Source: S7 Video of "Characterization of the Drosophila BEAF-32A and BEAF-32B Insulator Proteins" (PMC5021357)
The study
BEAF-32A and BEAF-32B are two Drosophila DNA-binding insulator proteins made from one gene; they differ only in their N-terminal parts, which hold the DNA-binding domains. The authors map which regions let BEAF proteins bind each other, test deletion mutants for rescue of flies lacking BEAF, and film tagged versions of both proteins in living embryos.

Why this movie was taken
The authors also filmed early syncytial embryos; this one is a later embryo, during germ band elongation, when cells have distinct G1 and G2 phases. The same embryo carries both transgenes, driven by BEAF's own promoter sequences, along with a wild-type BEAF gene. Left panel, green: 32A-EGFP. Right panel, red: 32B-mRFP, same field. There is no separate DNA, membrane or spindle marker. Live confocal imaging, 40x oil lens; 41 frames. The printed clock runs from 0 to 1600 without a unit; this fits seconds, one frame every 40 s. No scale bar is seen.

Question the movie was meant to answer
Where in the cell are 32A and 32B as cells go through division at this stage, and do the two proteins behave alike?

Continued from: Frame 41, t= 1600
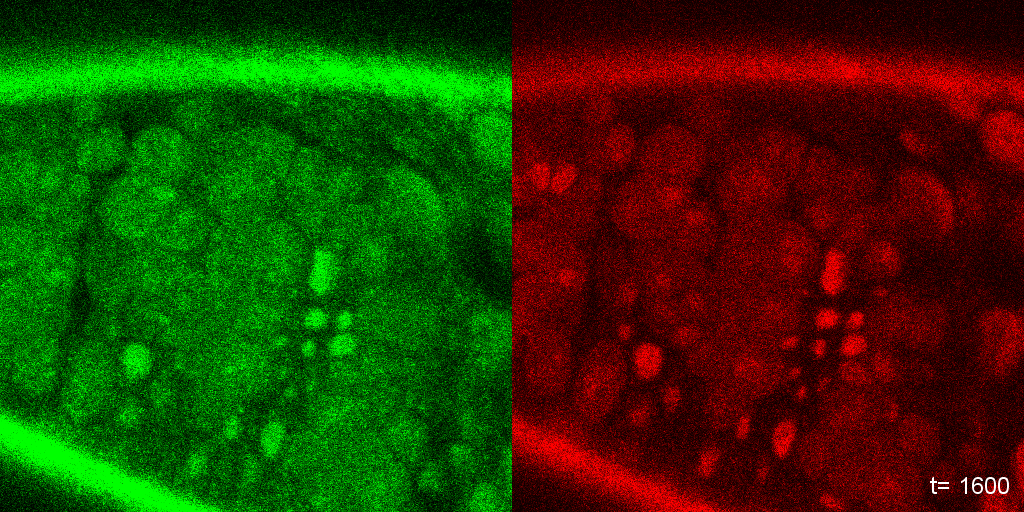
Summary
BEAF-32A and BEAF-32B fill interphase nuclei, spread through the cell when it enters mitosis, and keep a small fraction on what are probably chromosomes until the cell divides. At t=0, most cells hold both proteins in distinct nuclei. A cell beside the small-nuclei cluster is diffuse and round by t=240, elongates at t=440 and is two pale bodies by t=560. On the far side, two neighbours open by t=400, separate paired BEAF patches at t=640–680 and form four daughters by t=800. Mitotic entry then runs around the cluster, with nuclei replaced by broad, pale cells at t=720, 800, 840, 1040, 1200 and 1480, usually within one 40 s step. Cells that opened between t=680 and t=1040 divide in turn between about t=1000 and t=1400. Some small nuclei stay intact. Daughters remain mostly diffuse, and return of BEAF to compact nuclei was never followed; two adjacent bodies at t=1400–1600 are only weak candidates. Movement through focus complicates some individual readings.

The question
The movie largely answers this up to daughter formation. In interphase, 32A and 32B share the same nuclei (t=0, 360). In mitosis, most of each protein is diffuse through rounded cells (t=360, 1080), and the two leave together to within 40 s (t=680–720, 1440–1480). A minor part of both stays as a central patch for minutes (t=400–600, 840–960), splits in two in anaphase (t=640–680, 1000–1040, 1160, 1320–1360) and enters the daughters. This fits chromosome binding, more visible in 32B but present in 32A at the same places; without a DNA marker, spindle-associated protein is not excluded. No difference in behaviour is visible. Re-import, and whether both return together, remains unanswered.

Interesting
First, neighbouring cells enter mitosis minutes apart while some small nuclei in their midst stay intact (t=720–1080). This probably reflects a mitotic domain with later-dividing or deeper-lying cells inside it; I am moderately sure. A membrane marker, phospho-histone H3 and string (Cdc25) expression would test it.

Second, release to anaphase takes about five to six minutes in cell after cell (t=680–1000, 800–1160, 1040–1320), close to the five minutes from envelope breakdown to anaphase in germ-band cells [PMC11165716]. The long diffuse phase is therefore mostly ordinary mitosis. BEAF then stays diffuse in daughters for up to about three minutes (t=480–640), either because return is slow or because new nuclei lie out of the plane. Three-dimensional imaging with a histone marker and an NLS reporter would separate these.

Third, the retained patches raise the possibility that both proteins mark some sites through mitosis. In the study's syncytial films both proteins are instead depleted from interphase nuclei and enriched in the spindle region, so nuclear accumulation is a later behaviour. Filming each protein with a histone marker at this stage, and testing BED-finger mutants, would show whether retention needs DNA binding.

